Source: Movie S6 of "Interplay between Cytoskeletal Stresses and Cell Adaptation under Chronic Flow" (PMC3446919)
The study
The authors grow MDCK cells (canine kidney epithelial line) in a microfluidic channel, apply steady fluid shear stress, and use a FRET tension sensor inserted in α-actinin (actinin-sstFRET, Cerulean donor and Venus acceptor) to follow cytoskeletal stress and actin organisation over hours.

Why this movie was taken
It is part of the test of whether mechanosensitive ion channels take part in the response to flow. Cells expressing the sensor receive a shear stress of 0.74 dyn/cm2 in the presence of 100 µM Gd3+, a blocker of these channels. Single panel: acceptor/donor FRET ratio in a 16-colour map on black. Blue means low ratio (higher α-actinin tension), red means high ratio (lower tension); colour is not protein amount. Live imaging with a 63x objective, one image every 2 min for a stated total of about 3 h (86 frames in the file). According to the caption, an arrow marks the start of flow. No scale is given for the movie. Movie S5 is the matching CFP (actinin distribution) movie with Gd3+.

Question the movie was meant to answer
With mechanosensitive channels blocked, does tension in α-actinin change over time or across the cell when flow is applied, and how does the cell behave?

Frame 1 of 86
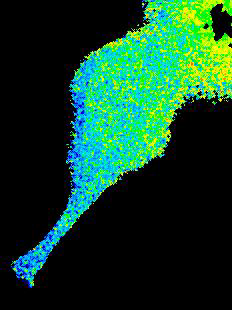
This MDCK cell holds its shape by balancing actomyosin contraction against adhesion to the channel floor. α-Actinin crosslinks its actin filaments, so pulling on the network stretches the sensor inserted in the crosslinker, separates Cerulean from Venus and lowers the FRET ratio. In many cells, shear can open mechanosensitive cation channels, and the calcium that enters can adjust myosin activity and actin assembly. Gd3+ blocks many of these channels, though not with perfect selectivity, so the experiment asks whether α-actinin tension still responds to flow without them.

No flow arrow is visible yet, so I take this as the resting state. The cell is already polarised: a broad body narrows into a long process ending in a flared foot, probably an adhesion that holds the process taut; the matching CFP movie shows a bright α-actinin spot there. On the other side the cell continues into a neighbour so rich in sensor that it saturates the CFP image. The ratio is lowest along one long free margin and in the process and foot, and highest on the opposite margin and toward the neighbour. Tension between anchors could explain this, but an unsheared cell from the same study (Movie S4) shows the same gradient in the same direction of the imaging field. Much of it may therefore be optical, and only differences between regions at the same position in the field, or changes over time, are safe evidence for tension.

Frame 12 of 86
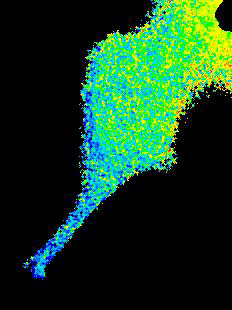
Flow began around 12 min, when the arrow appears, so this frame is roughly 10 min into shear. α-Actinin shows no abrupt, lasting tension response. The body's ratio was creeping up before flow, jumped in the onset frame and partly fell back, and now sits about 0.7 of the map's 16 levels above its resting mean, roughly where the earlier drift would have taken it. This slight apparent unloading of the crosslinker cannot simply be credited to shear: the cell's own contractility, Gd3+ or a small displacement across the field's ratio gradient could each contribute.

The cell is meanwhile remodelling. The foot shrinks from a flare to a narrow tip, as if its adhesion is partly peeling under the process's pull, a trend that started before flow. The long margin has not retracted: it moves inward together with the nucleus and the attached neighbour, so either the pair or the stage is moving. After onset, the rounded corner of the opposite margin pushes out and sharpens, and the edge between it and the process bows inward, probably spanning a newly strengthened anchor. So actin remodelling continues in Gd3+, but a role for shear is unproven.

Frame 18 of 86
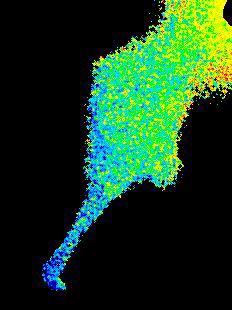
The cell is shifting its grip: it protrudes at one corner while pulling in elsewhere, with no clear matching change in α-actinin tension across the body. About 22 min into shear, the sharpened corner has grown into a blunt lobe pointing along the process side, and the arch between them has deepened, which supports the earlier idea of an anchor there. The lobe's ratio is higher than the foot's, but it lies on the side of the field where ratios read higher, so this does not show that its actin carries less load. The arch edge reads lower than the cytoplasm just inside it, as if pulled between two anchors.

Meanwhile the shoulder at the far end of the long margin retracts steadily into an oblique edge. The foot shifts inward relative to the nucleus, the process swings steeper and the tip hooks, probably because adhesions slip on one side and hold on the other, rather than simply peeling away.

Actin remodelling clearly continues in Gd3+. The ratio gradient across the cell also persists, but it cannot be read as tension polarity while an unsheared cell shows the same one. Whether shear drives this motion remains unclear.

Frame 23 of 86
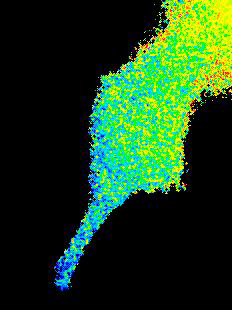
The cell is realigning its process onto the anchor that still holds. About 32 min into shear, the end of the hooked foot has barely moved, while the elbow beside it has drawn inward until the process runs almost straight. This supports the earlier idea that adhesions slip on one side and hold on the other; because the tip stays put, stage drift alone cannot explain it. Contraction along the process probably pulled it straight.

Beside the process, the cell edge fluctuates in thin, short-lived projections around the lobe, then fills the notch to make a broader, flatter front, probably by local actin assembly. The low-ratio rim of that notch weakens as it fills, consistent with a tensed edge giving way to less loaded actin. The far shoulder keeps retracting.

The body's ratio has crept up by roughly half a level since the previous note, on top of frame-to-frame flicker of similar size. Yet the cell and its neighbour have together moved toward the side of the field where ratios read higher, and at a fixed position in the field the value has hardly changed since just after flow onset. Reshaping therefore continues in Gd3+ without convincing evidence that α-actinin is unloading across the cell.

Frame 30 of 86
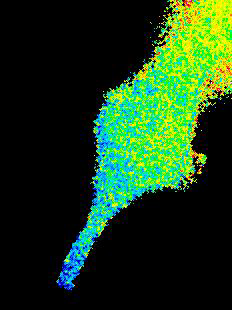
The cell keeps its foot nearly in place while its body and the attached neighbour move together away from it. About 46 min into shear, the nucleus, both flanks and the neighbour have shifted by a similar amount, and the foot by less. Either the joined cells are moving as a unit over an anchored foot, or the stage drifts while the foot slips the other way; without a fixed landmark the frames cannot decide. The body's width is almost unchanged, so it has not yet spread. The shoulder keeps retracting and becomes more rounded.

The corner opposite the process probes the substrate repeatedly: small projections appear and withdraw, and a knob now stands out from the flank, probably a small actin-driven protrusion or ruffle. Its high ratio is unreliable because signal there is weak. The flat front noted earlier did not last: it has become a smooth arch whose rim reads about one level below the adjoining cytoplasm, consistent with a tensed edge re-forming between corner and process.

The broad ratio gradient is unchanged, and the body's slightly higher ratio again fits its new position in the field, so motility continues in Gd3+ without a demonstrable cell-wide α-actinin response.

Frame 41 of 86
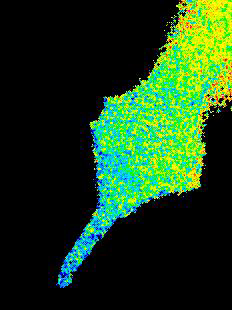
The cell is now spreading. Up to about 68 min into shear, the body widens by roughly a tenth, and relative to the nucleus both the long margin and the opposite flank move outward. The knob was absorbed or withdrawn early; small protrusions then came and went at the same corner before the edge settled into a straighter flank with a sharp angle. Actin assembly followed by firmer adhesion would explain this.

The body also fills in toward the process, shortening its narrow part and flattening the arch. The rim of this arch reads markedly lower than the cytoplasm just inside it, so its actin is probably loaded between the corner and the process. At the far shoulder, the rounding noted earlier has not lasted: its corner stays put while the adjoining edge retracts into a concave curve, suggesting contraction between anchors. The foot still holds.

The broad gradient, lowest along the long margin and process, is the same, and the body's ratio has levelled off. In Gd3+ the cell therefore reshapes and spreads without clear global loading or unloading.

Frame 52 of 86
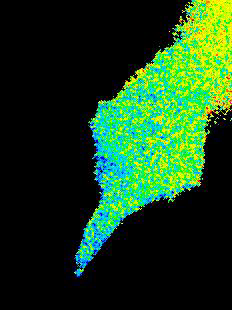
The cell is now losing its grip at the foot and drawing the process in. By about 90 min into shear, the tip has slid toward the body and thinned to a point while the body's corners stay put, so this is not stage drift. The process shortens and becomes a cone with a broad base, probably because adhesions at the tip slip or disassemble while contraction pulls cytoplasm back. The anchor that held earlier is now failing gradually, without a sudden snap.

At the far shoulder, the concave edge has filled outward to become nearly straight, mostly late in this interval, so local protrusion has replaced the earlier retraction there. The flank opposite the long margin has almost stopped advancing.

The process has a higher ratio than at rest, as a slipping anchor would predict. But it has also moved toward the side of the field where ratios read higher, so unloading is not proven. It still reads lower than the body at a similar position in the field, which fits a process that stays under tension, although thin regions bias the ratio. The body shows no clear cell-wide tension shift in Gd3+.

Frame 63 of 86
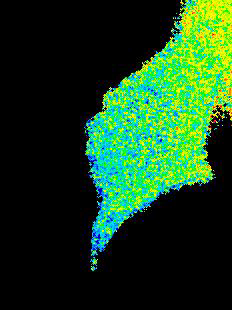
The cell is pulling its process into a tapered tail while extending its other corners. Over the interval to about 112 min into shear, the foot slides steadily sideways under the body. The wider cytoplasm then withdraws from it, leaving a thin thread that still reaches the substrate, probably a retraction fibre on a small remaining adhesion.

The corner opposite the process extends and sharpens while the flank beside it becomes concave, probably because actin assembly and adhesion hold the corner as contraction draws the edge inward. The arch bulges briefly, then smooths and fills slightly. At the far shoulder, the corner is first cut back to an oblique edge before a new lobe grows beside it and the end of the long margin pushes outward.

The tapered process keeps the raised ratio it reached earlier, still below that of the body; the thread itself is too weak to judge. Because the process is swinging under the body, its ratio would rise with its position in the field even without unloading. Body-wide values fluctuate without a trend, so even this marked reshaping in Gd3+ brings no clear cell-wide shift in α-actinin tension.

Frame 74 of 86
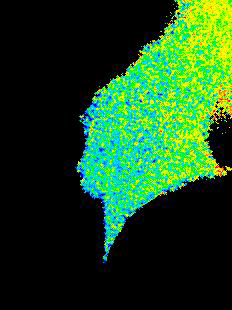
The cell builds a lobe at the base of its tail while the tail slips toward the opposite corner. By about 134 min into shear, the lobe fills the hollow where the long margin met the tail, leaving a sharp step; the rest of that margin has not advanced relative to the nucleus. Actin assembly with new adhesion probably builds the lobe. The tail tip first slides sideways, then shortens slightly, so its remaining anchor is probably slipping or turning over under contraction rather than letting go.

At the far shoulder, the lobe squares off, then merges into a smoother edge farther out, a net gain for the cell. The corner opposite the tail draws out into a fine point, whose high ratio is unreliable because signal there is weak.

The new lobe has the low ratio of its margin, while protrusions on the opposite flank had high ratios. Young protrusions therefore share no common tension signature; the ratio follows their place in the imaging field. The tail's ratio has risen again as it moved across the field, yet stays about one level below the body at the same position, so it may still be under tension. The body shows no clear overall shift in Gd3+.

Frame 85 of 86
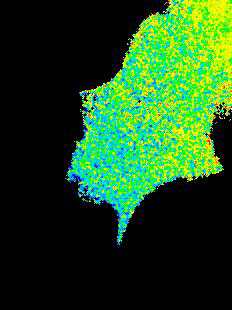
The cell keeps drawing in its tail while its other edges repeatedly protrude and withdraw. By about 156 min into shear, the tail has shortened and narrowed at its base, with its tip sliding steadily sideways, so contraction is probably dragging a slipping anchor.

The lobe beside the tail smooths away within minutes, so my suggestion that new adhesion secured it now looks doubtful. A thinner flap then grows there, becomes ragged and spreads into a low frill, probably a weakly attached lamellipodium or ruffle. At the far shoulder, a lobe forms, partly withdraws and returns broader. The edge beside it hollows toward a sharpened corner, consistent with contraction between anchors. The corner opposite the tail loses its fine point.

Gaps in the flap and sharpened corner mark weak signal and unreliable ratios. The broad gradient is unchanged, and the smooth arch still has a rim of lower ratio than the cytoplasm inside it, the better sign of locally loaded α-actinin. Thus, in Gd3+, this cell stays motile without a clear sustained tension response to flow, though this movie alone cannot show that blocked channels are the reason.

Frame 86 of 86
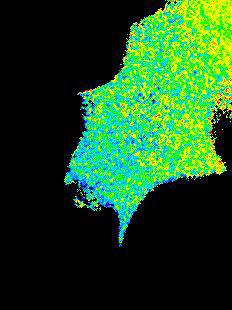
The cell ends the movie still remodelling its edges, about 158 min into shear. In this single 2-min step the flap beside the tail reaches slightly farther out while gaps widen between its frayed rim and the body. This fits a thin lamellipodium or ruffle, with too little sensor behind its rim to be displayed, so the gaps need not be real holes. The rim's mixed ratios are equally unreliable.

At the far shoulder, the rounded edge pushes out into a squarer corner, probably by fast local actin assembly; earlier lobes there came and went, so it may not last. The tail barely changes, so its remaining contact holds for now.

The ratio keeps its gradient, lowest toward the long margin and tail, as it had before flow. In Gd3+, this cell therefore reshapes extensively without a clear, sustained α-actinin response. In the study's untreated cell (Movie S2), the ratio rose by about two levels within some 24 min of the same shear and later fell back, so the blocked cell's response is at least much weaker. One cell per condition cannot attribute that to the channels.

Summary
This MDCK cell balances actomyosin contraction against adhesion. α-Actinin crosslinks its actin, and the sensor's FRET ratio falls as the crosslinker is loaded. At rest (0 min), the cell is polarised, with the lowest ratio along one long free margin and in an anchored process, and a higher ratio toward the opposite flank and a bright attached neighbour. The body's ratio is already rising when flow begins at about 12 min, and goes on rising slowly until about 60 min before levelling off.

By 44 min of movie time, one corner has pushed out and the process has straightened. From about 58 min the body widens, by roughly a tenth at 80 min. From about 80 to 124 min the foot loses its grip and the process becomes a tapered tail, probably as adhesions slip under contraction. By 146 min, the cell bulges beside the tail. At the end, 170 min, it has a shorter tail, a ragged flap and a new squared corner at the far shoulder.

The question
The movie answers partly. The body's ratio rises by about 1.7 of 16 levels between frame 1 and frames 31–45. However, the cell and its neighbour also move toward the side of the field where ratios read higher, then partly back. At a fixed position in the field, only a rise of roughly half a level around flow onset remains, part of it before flow. The jump in the onset frame is no larger than later flicker. In the untreated cell of Movie S2 the ratio, also drifting up before flow, rises about two further levels within some 24 min and then recovers. In the unsheared cell of Movie S4 it changes little. The Gd3+ cell's response is therefore weak or absent, as expected if the channels contribute.

Across the cell, the gradient precedes flow and survives extensive reshaping. The unsheared cell shows the same gradient in the same direction, so much of it is probably optical. One cell per condition cannot prove that blocked channels explain the missing response, or separate flow-driven from spontaneous motility.

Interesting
1. The ratio follows position in the field: a given place keeps nearly the same value from about frame 8 on while the cell passes over it, and the lobe near the tail (frame 74) reads low like its margin. Uneven illumination, imperfect channel alignment or background could cause this; background errors are known to create false gradients near cell edges (PMC8418531). Confidence is high for the pattern and moderate for an optical cause. Test with a tension-insensitive sensor, shading correction and rotation of the sample.

2. The tail shortens slowly and slides without snapping free (frames 41–86). Calcium entry through mechanosensitive channels can drive adhesion disassembly via calpain, and loss of the channel TRPC1 speeds lamellipodial protrusion in MDCK cells (review, PMC8240554), so Gd3+ might both delay release and favour the lively edges. Confidence is high for slow retraction and low for a drug effect. Test with calcium and paxillin imaging, Gd3+ washout and channel knockdown.

3. The concave arch beside the process has a thin low-ratio rim, weak at rest and when the notch fills (frame 23), and two to three levels below the adjoining cytoplasm later (frames 41, 74, 86). The CFP movie shows an α-actinin line there at times, and the field gradient does not explain it. A contractile actin arc may form between anchors. Confidence is moderate, because edge ratios are noisy. Test with actin and myosin imaging and laser cutting, looking for recoil and a ratio rise.

